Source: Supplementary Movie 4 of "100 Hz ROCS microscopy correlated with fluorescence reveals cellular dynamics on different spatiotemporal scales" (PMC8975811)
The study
The authors use rotating coherent scattering (ROCS) microscopy, a label-free laser technique with about 160 nm resolution and 10 ms per image, to film several kinds of living cells and compare their motions on different timescales.

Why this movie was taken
It compares two frame rates on the same living J774 mouse macrophage, which has many adherent filopodia (thin protrusions around its edge). No treatment is mentioned. Illumination is in total internal reflection mode, so mainly the outer cortex near the coverslip is imaged. False colour shows scattered light intensity (brighter = more scattering), not a specific molecule. Left: 10 Hz version, made by averaging each 10 frames of the 100 Hz recording. Middle: 100 Hz recording. Right: intensity difference between the two. Printed clocks run from 0 to about 6.1 s and differ slightly between panels; movie frames are about 0.04 s apart. Scale bars 5 µm.

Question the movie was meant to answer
Does the frame rate change what can be seen of the cell's structures and their movement, and if so, where in the cell?

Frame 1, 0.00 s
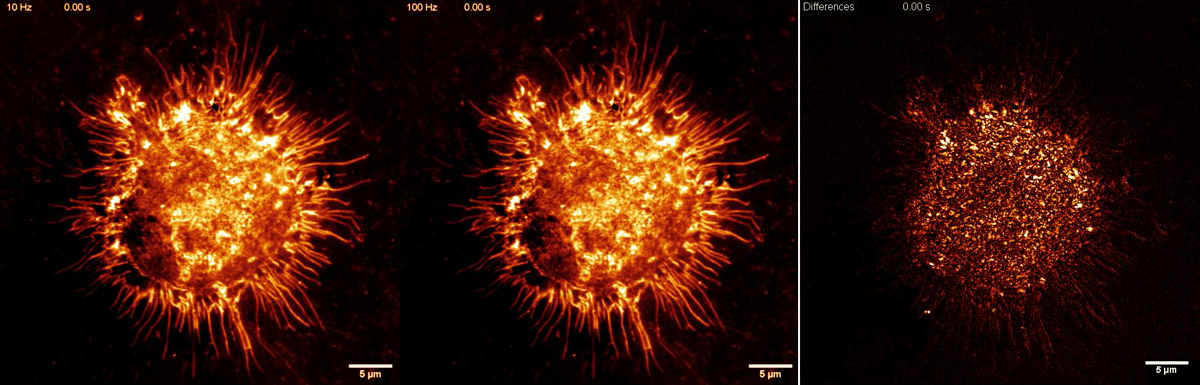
This J774 macrophage is spread on glass and anchored by a radial fringe of filopodia, which macrophages use to probe their surroundings and hold particles (PMC3791455). From other work, each filopodium is a membrane tube around bundled actin filaments, growing by polymerisation at its tip and drawn back by retrograde flow. The cell body behind them is lined by an actin-myosin cortex under the plasma membrane, a thin mesh that is constantly remodelled and jostled by heat, motors and passing vesicles. Scattering in the evanescent field reports mostly this lower face, without identifying molecules. A darker patch near one edge of the body is probably membrane lifted off the glass, or a flat region of nearly uniform refractive index, which this technique also shows as dark (PMC4964612).

The experiment asks which parts move within the 100 ms that the 10 Hz average blurs together. Already the cell divides in two: its filopodia, many of them several micrometres long and mostly straight, look alike at both rates and leave only faint traces in the difference, whereas the body is filled with fine difference grains and brighter clusters toward its margin. Brightness does not explain this, because the body differs about three times as strongly as filopodia that scatter equally. The cortex and nearby organelles therefore probably fluctuate faster than the adherent filopodia, although one frame cannot show direction or persistence.

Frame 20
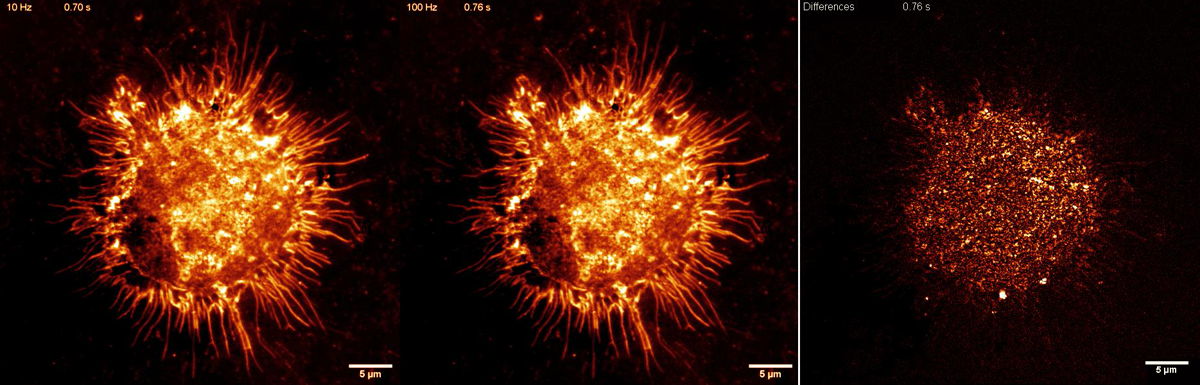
The cortex keeps rearranging on the spot while the macrophage's overall architecture holds still. Over about 0.7 s the filopodia keep their lengths, angles and attachments, and the dark patch keeps its outline. That fits adhesion plus stiff actin bundles: in HeLa cells, filopodia grow at about 67 nm/s and retrograde movement runs at about 31 nm/s (PMC6689027), too little to resolve here.

Beneath the body, the difference grains are redrawn repeatedly without a consistent drift, suggesting local jostling of cortex, membrane and vesicles rather than flow. They extend into the dark patch, so brightness alone probably does not explain them, though small height changes or interference could contribute. Brighter clusters come and go, often near the upper margin, while a few spots at the lower edge recur and are now strong, perhaps loosely tethered vesicles or filopodial bases. The filopodia's difference traces are fainter than at the start. Specks on the bare glass shift together with the filopodia by about ten nanometres, so such traces, when they appear on many filopodia together, reflect movement of the whole field rather than of individual filopodia.

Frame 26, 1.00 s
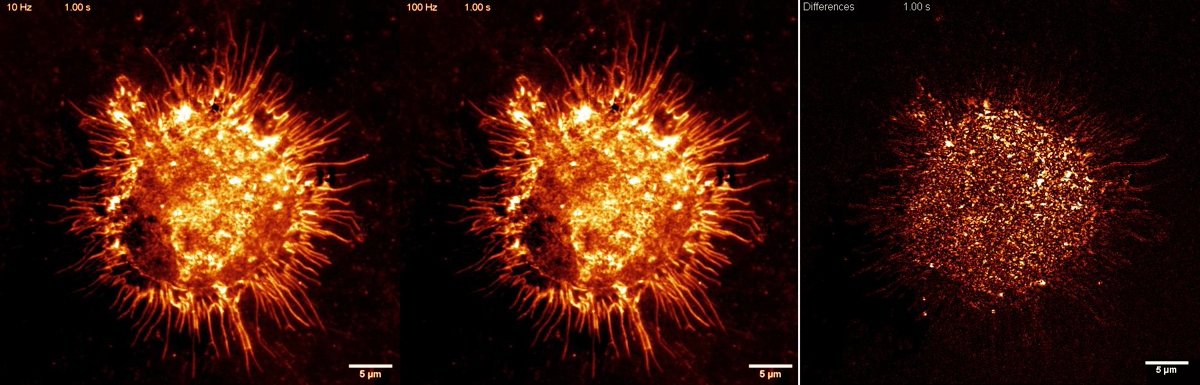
The cortex seems to lose its fine arrangement gradually, over tens of milliseconds, while the cell's overall layout and filopodial lengths stay unchanged. The body's difference signal is strong at 0.80 s, weak at 0.84 s, stronger again at 0.88 s, weak by 0.96 s and strong at 1.00 s. Each 10 Hz image resembles the cell most closely about 50 ms after its label, so the signal is lowest near mid-window and highest toward the edges. Uncorrelated noise would not do this, but cortex, membrane and vesicles displaced progressively through the window would; these swings are therefore probably not bursts of activity.

Filopodial traces also vary, but together with slight shifts (about 7 nm at 1.00 s) and roughly 1% brightness changes of the whole field, so they do not require the filopodia to bend. They remain fainter than the body. A spot near the base of the tufted protrusion recurs in place. The main lower-edge spot stays strong from 0.80 to 0.92 s, even when the body is weak at 0.84 s, then drops out at 0.96 s. That suggests faster local jostling, perhaps of a tethered vesicle or a short protrusion.

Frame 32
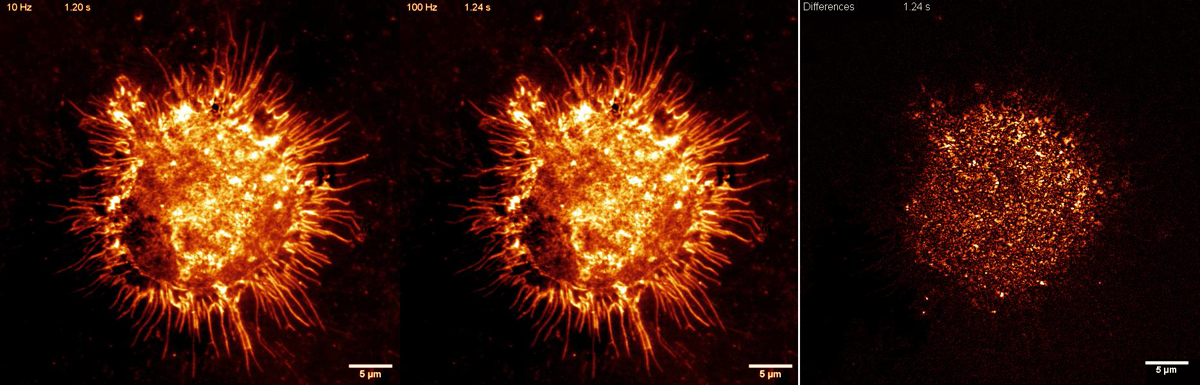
The cortex keeps rearranging over a wide range of times while the macrophage's outline, dark patch and filopodial lengths hold. The difference is strong at 1.00 s, weak at 1.04 s, partly recovered at 1.08 s, weak again by 1.16 s, strong at 1.20 s and weak at 1.24 s. Two further averaging windows thus strengthen the earlier reading of progressive displacement, not bursts of activity. The 100 Hz images show no separate fast and slow step: the body's texture becomes steadily less alike from 40 ms to about 1 s, as a crowded mesh exploring many small configurations would.

Near mid-window the filopodial traces almost vanish, but the body stays grainy. At equal brightness the body still differs about four times as strongly as the filopodia, so detection noise can supply only a small part of this grain. Cortex, membrane and vesicles therefore jostle within a window that even a centred 100 ms average blurs.

Small spots along the lower edge persist even in weak phases, supporting fast, confined motion, perhaps of tethered vesicles. Clusters along the right flank change position without a consistent direction, arguing against directed flow there.

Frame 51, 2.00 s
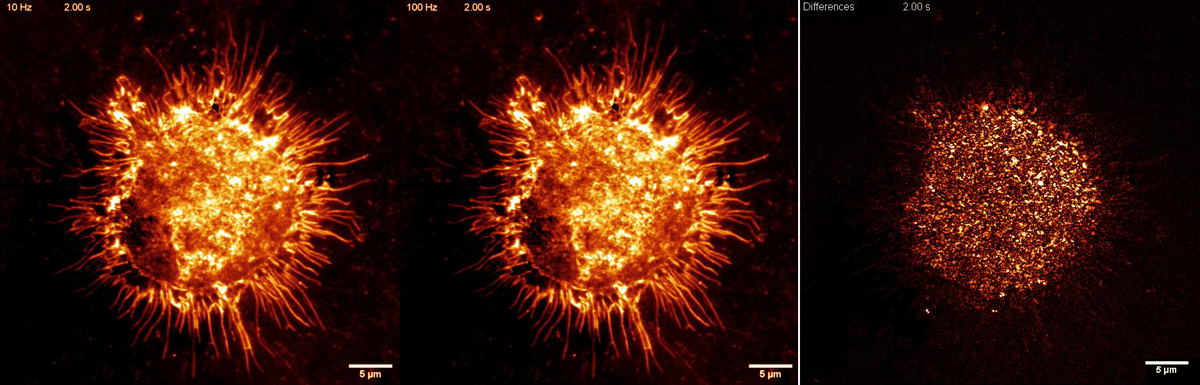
The macrophage's cortex is not equally restless everywhere. The flank between the top and right of the body gives the densest strong differences, notably at 1.60 and 2.00 s. Part of this is brightness, since the flank scatters somewhat more than the centre and clearly more than the lower body. Yet between sites of equal brightness the upper body still fluctuates about a quarter more than the lower body over 40 ms, and about 40% more over 400 ms. The cortex there is probably softer, less firmly attached or richer in moving vesicles, though greater sensitivity to height changes is possible.

On that margin, an elongated cluster stands out at 1.48 s but not at 1.60 s, as would fit a brief local displacement of membrane or a filopodial base rather than lasting protrusion. The body remains weak near mid-window (1.36 s) and strong at window starts (1.60, 2.00 s), supporting progressive displacement. At the lower edge a short rod-like scatterer appears near 1.56 s, changes angle from frame to frame and fades after about 0.3 s. It may be the base or tip of a short protrusion waving into the evanescent field. Filopodial lengths, attachments and the dark patch remain unchanged.

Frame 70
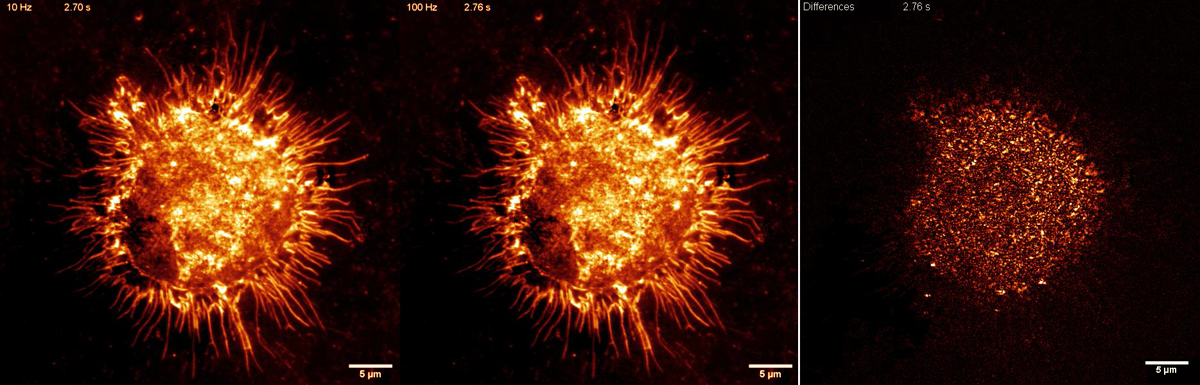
The macrophage's cortex keeps losing and re-forming its fine arrangement. The body's difference signal is strong at window starts (2.00, 2.40 s), intermediate about 20 ms in (2.12, 2.52 s) and weaker at 40-60 ms (2.24, 2.64, 2.76 s). This graded fall again fits displacement accumulating over tens of milliseconds, with the remaining grain reflecting mostly faster jostling.

The flank between top and right is again most restless when the signal is high: dense clusters at 2.40 s, partly rearranged by 2.52 s, without a consistent direction. A softer or less firmly attached cortex there remains a guess.

Several lower-edge spots stand out at 2.76 s although the body is fairly quiet, strengthening the case for small, bright objects, perhaps vesicles or filopodial bases, jostling faster than their surroundings. Another cluster recurs in place inside the body near the tufted protrusion, suggesting confinement rather than transport.

A slower change also shows: a bright clump of membrane or cortex on the top margin thins and dims over this second, so part of the lower face is being remodelled. Filopodial lengths and the dark patch remain unchanged, and the cell keeps its outline.

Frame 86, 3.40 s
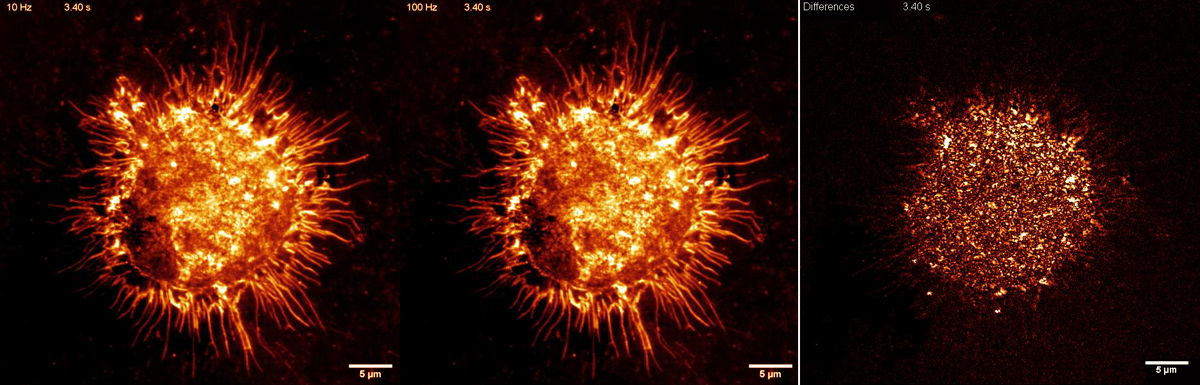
A small site at the base of the tufted protrusion jumps to a brighter state while the rest of the macrophage keeps its usual pattern. Its scattering rises by about a quarter between 3.24 and 3.28 s and then stays high. The difference signal is strong at 3.20, 3.24 and 3.28 s, because the 10 Hz average straddles the jump, quiet at 3.32 and 3.36 s, and strong again at 3.40 s. A vesicle arriving at or dropping against the membrane, or a patch of membrane settling closer to the glass, could do this within 40 ms; the site stays put, so transport along the surface is not evident.

On the right flank, a patch a micrometre or so across brightens more slowly, by about a quarter since 2.7 s, and the dense clusters at 3.40 s sit on it. By contrast, a cluster near the dark patch at 3.20 s is gone by 3.28 s. Across the body, the difference is lowest at 2.96 s, near mid-window, intermediate about 80 ms in (2.88, 3.08, 3.28 s) and strongest at window starts (3.20, 3.40 s). That recovery on the late side supports progressive displacement. Filopodial lengths and attachments are unchanged.

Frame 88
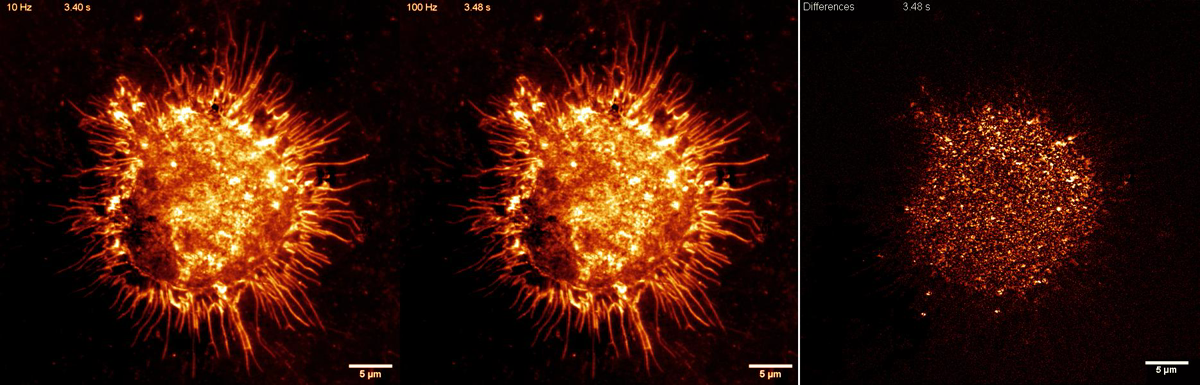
The site at the base of the tufted protrusion partly falls back from its bright state. Its scattering, raised since 3.28 s, drops between 3.44 and 3.48 s. The difference signal is still strong at 3.44 s, near mid-window, when the body has weakened, but by 3.48 s only a faint streak remains. Strong mid-window signal is not expected from steady drift, and an abrupt fall inside the averaging window explains it. A vesicle pulling away from the surface, or a membrane patch lifting slightly after about 0.2 s, would fit.

On the right flank, which has stayed brighter since about 3 s, one compact cluster stays strong at 3.44 s and is weaker by 3.48 s. Nearby, an elongated signal on the upper-right margin remains in all three frames, as would fit a filopodial base or membrane fold moving repeatedly in place. The lower-edge spots also persist, though dimmer. Filopodial lengths and the dark patch are unchanged, so these local fluctuations still leave the macrophage's architecture intact.

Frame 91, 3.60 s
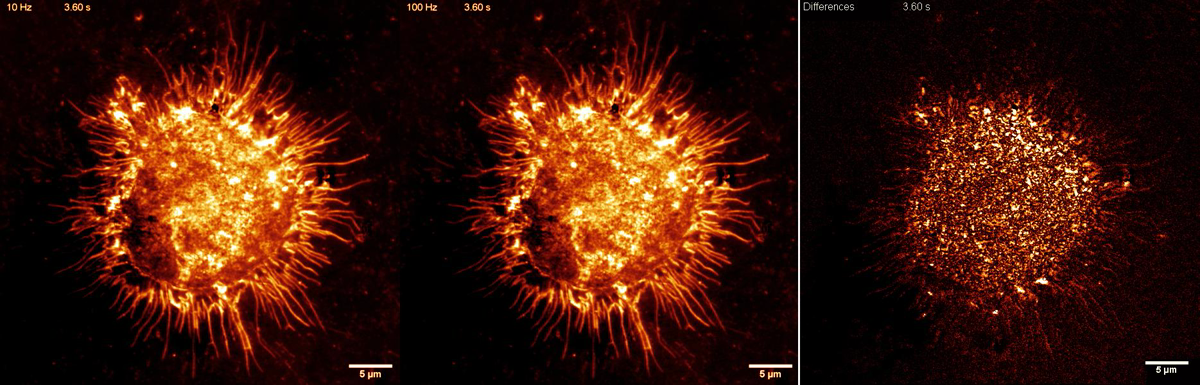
The macrophage's cortex completes another cycle of gradual rearrangement without moving its anchors: the body's difference signal is moderate at 3.52 s, lower at 3.56 s and strongest at the window start, 3.60 s. Faint traces then return on many filopodia at once. The whole field, specks on the bare glass included, is displaced by about 5 nm and changes brightness by about 2% at that moment, so these traces do not show growth or bending, and filopodial lengths are unchanged.

The upper cortex, from the top toward the right flank, is again the most restless, but its brightest sites change: a spot on the top margin at 3.52 s is gone by 3.56 s, when compact clusters stand out on the right flank. Brief membrane or vesicle displacements probably cause these flares. The elongated margin signal I noted has faded, so repeated motion in place is less secure there.

Two lower-edge spots hold their positions throughout while another flares at 3.52 s, supporting confined objects. The site at the base of the tufted protrusion is inconspicuous at 3.52 and 3.56 s; signal returns near it at 3.60 s, so lasting calm is unproven.

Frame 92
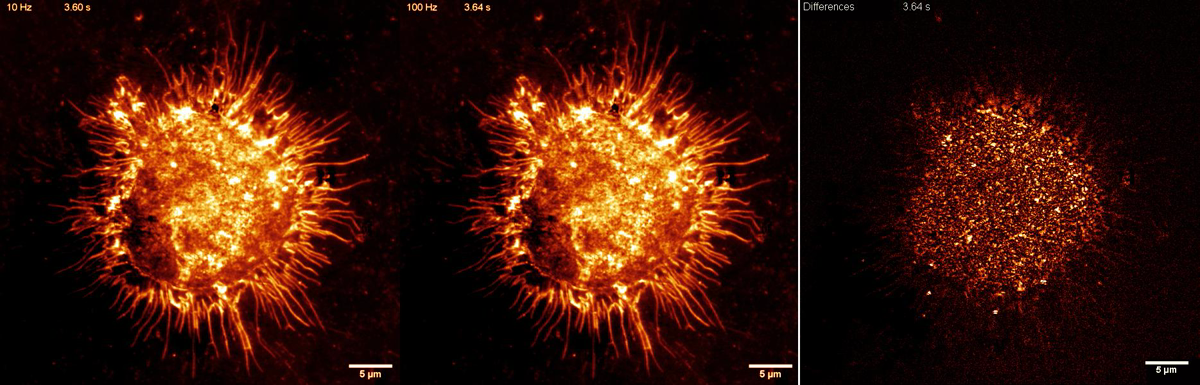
The cortex between the top and right flank owes much of its excess to displacement through the window. At the window start (3.60 s) its difference signal forms coarse, dense clusters, but by mid-window (3.64 s) most have dropped out, leaving fine grain spread more evenly over the body, dark patch included. The coarse clusters are therefore probably patches of membrane or cortex displaced together over tens of milliseconds. The flank is not restless only on that slower scale, however: in earlier mid-window frames (3.44-3.56 s) it kept much of its excess, and at equal brightness it fluctuates more than the lower body even within 40 ms. The fine grain is shared by the whole lower face and is mostly real jostling, since it is about three times stronger than on equally bright filopodia.

The filopodial traces weaken too, as the whole field returns to within about a nanometre of its average position.

Several small spots along the lower edge stay exactly in place, supporting confined objects that jostle quickly. Signal near the tip of the tufted protrusion disappears, while a compact cluster stands out inside the body near its base, the same neighbourhood that flickered earlier. The cell's layout is unchanged.

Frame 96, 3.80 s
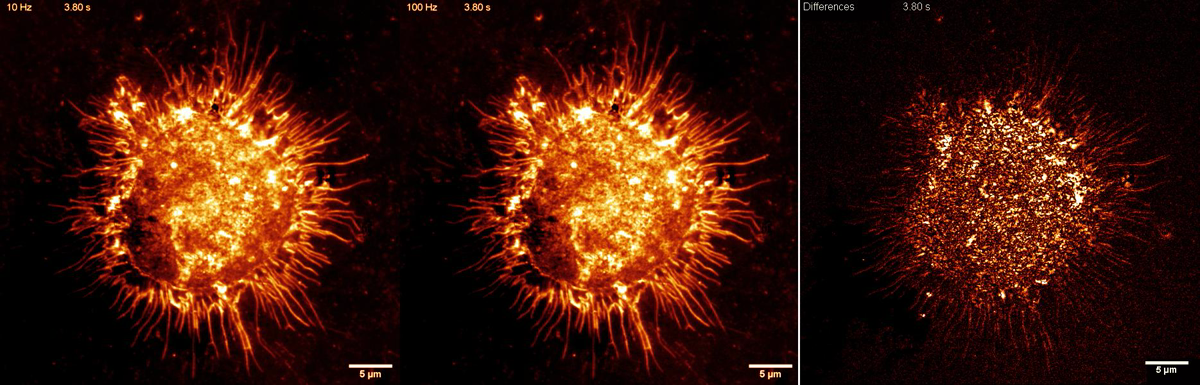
The macrophage's cortex again shifts as coherent patches over tens of milliseconds, most strongly along the right flank. There the difference signal is weak at 3.64 s, shows a few clusters at 3.68 and 3.72 s, fades by 3.76 s, and at the 3.80 s window start forms a dense, elongated patch. Membrane or cortex changing height together could explain this, and the same part of the flank has scattered more strongly since about 3 s. Many filopodia regain faint traces at the same time, when the whole field is displaced by about 9 nm, and their lengths and attachments hold.

The body is quieter at 3.68 s, 80 ms into its window, than at 3.72 s, 20 ms into the next. This does not mean an uneven pace: the 10 Hz image now matches the cell best about 65 ms after its label, so 3.68 s lies close to mid-window and 3.72 s nearer an edge.

A site inside the body near the base of the tufted protrusion stays visible throughout, even at mid-window, and strengthens at 3.80 s, probably a confined vesicle cluster or membrane patch. By contrast, a band of clusters crossing the lower right body at 3.72 s is gone by 3.76 s.

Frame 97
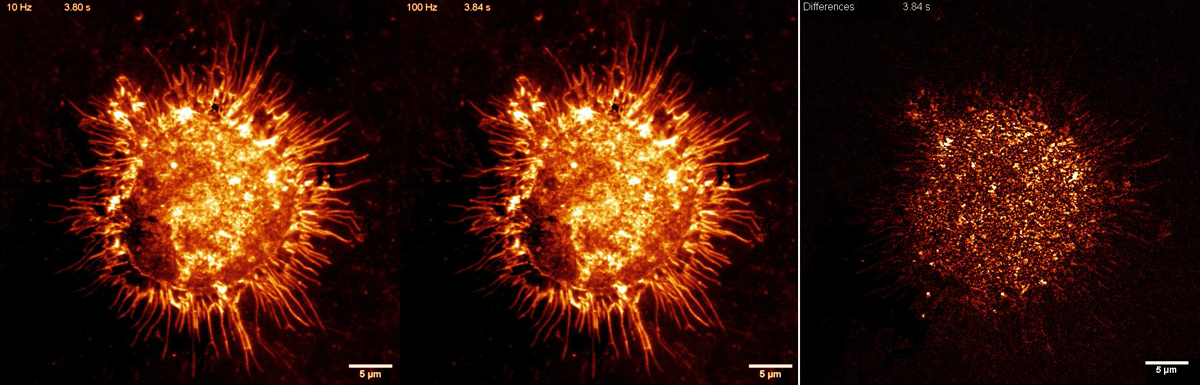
The cortex of the right flank passes back toward its average arrangement within about 40 ms, so the fine patch that stood out at 3.80 s was a brief displacement. It rides on a longer-lived change: this part of the flank has scattered about a quarter more since about 3 s and is now near its brightest, as membrane lying closer to the glass or gathered material would. By 3.84 s the elongated difference patch has broken up, leaving a compact cluster at its upper part. Probably a stretch of membrane or cortex moved together and slowly, while a smaller element within it, perhaps a vesicle or fold, fluctuates faster.

The site near the base of the tufted protrusion shrinks similarly but persists, as do three lower-edge spots, which keep their positions. Confined jostling still fits these best. The top-margin signal largely disappears, and a small cluster in the upper body becomes distinct, too briefly to call a new event.

Filopodial traces fade together as the shift of the whole field halves, while the filopodia themselves are unchanged. The fine grain left across the body marks faster cortical jostling, with a small contribution from detection noise.

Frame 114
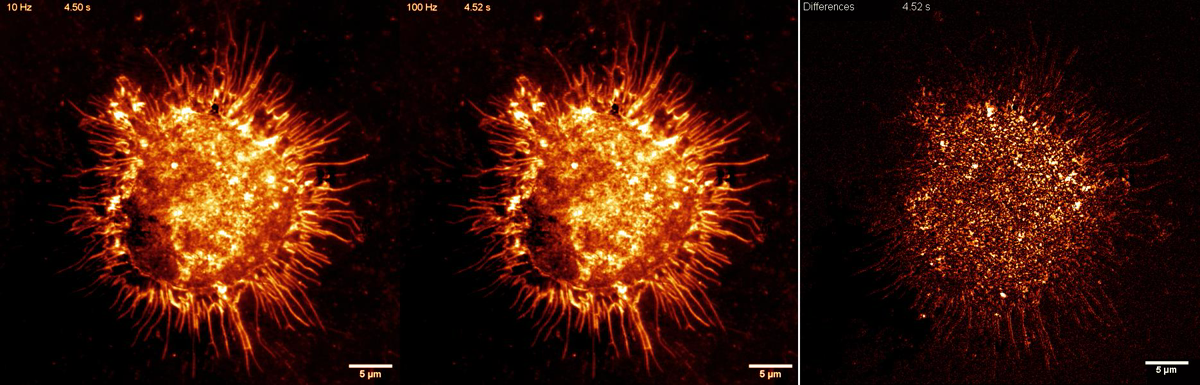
The macrophage's cortex continues its gradual rearrangement without reshaping the cell. The body's difference signal is low at 3.96, 4.08 and 4.16 s, late in their windows, but peaks at every other window start (4.00, 4.20 and 4.40 s) and remains substantial at 4.52 s, 20 ms into the next. The average now matches the cell best nearly 70 ms after its label, compared with about 50 ms at the start, because the two recordings have slipped slightly against each other. Late-window frames are therefore quiet for reasons of timing, and the cortex shows no sign of changing pace.

On the right flank, dense clusters at 4.40 s partly persist at 4.52 s, again fitting slow, coherent displacement. The brightness gained there since about 3 s is now subsiding. The site near the tufted protrusion's base is instead strong at 4.24 and 4.28 s but inconspicuous at 4.40 s, when the body peaks, so it probably jostles independently, perhaps as a confined vesicle cluster. A lower-edge spot also recurs in place.

Filopodial traces return together at 4.40 and 4.52 s, including along the lower fringe, while lengths and attachments hold. The whole field, glass specks included, is then displaced by 8-10 nm, which is enough to explain them.

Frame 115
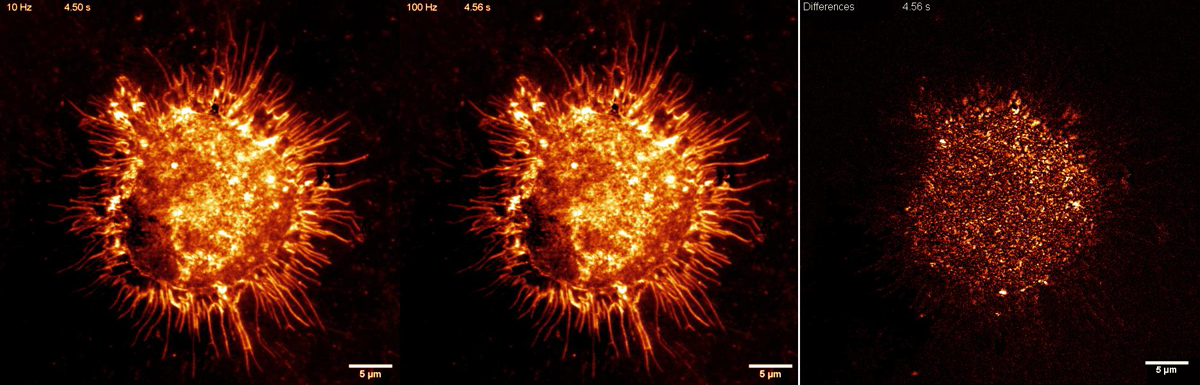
The macrophage's cortex again passes close to its average arrangement, which strips away the slower displacement and exposes faster, local motion. The filopodial traces that were clear at 4.52 s nearly vanish together by 4.56 s, although the filopodia themselves are unchanged. The whole field moves from about 10 nm off its average position to within about 2 nm over the same 40 ms, so the traces reported that shared shift rather than bending.

The right flank's chain of dense clusters thins to one compact cluster at the same spot, so much of the chain was probably membrane or cortex displaced slowly together. The site near the base of the tufted protrusion and the main lower-edge spot also stay strong in place, as confined vesicles or filopodial bases jostling quickly would. The body's remaining grain is about three and a half times that of equally bright filopodia, which marks it as mostly real cortical motion.

Against this quieting, a short chain of spots strengthens along the lower-right margin. A membrane fold or neighbouring filopodial bases fluctuating within tens of milliseconds could cause it, though a single frame cannot show whether it lasts.

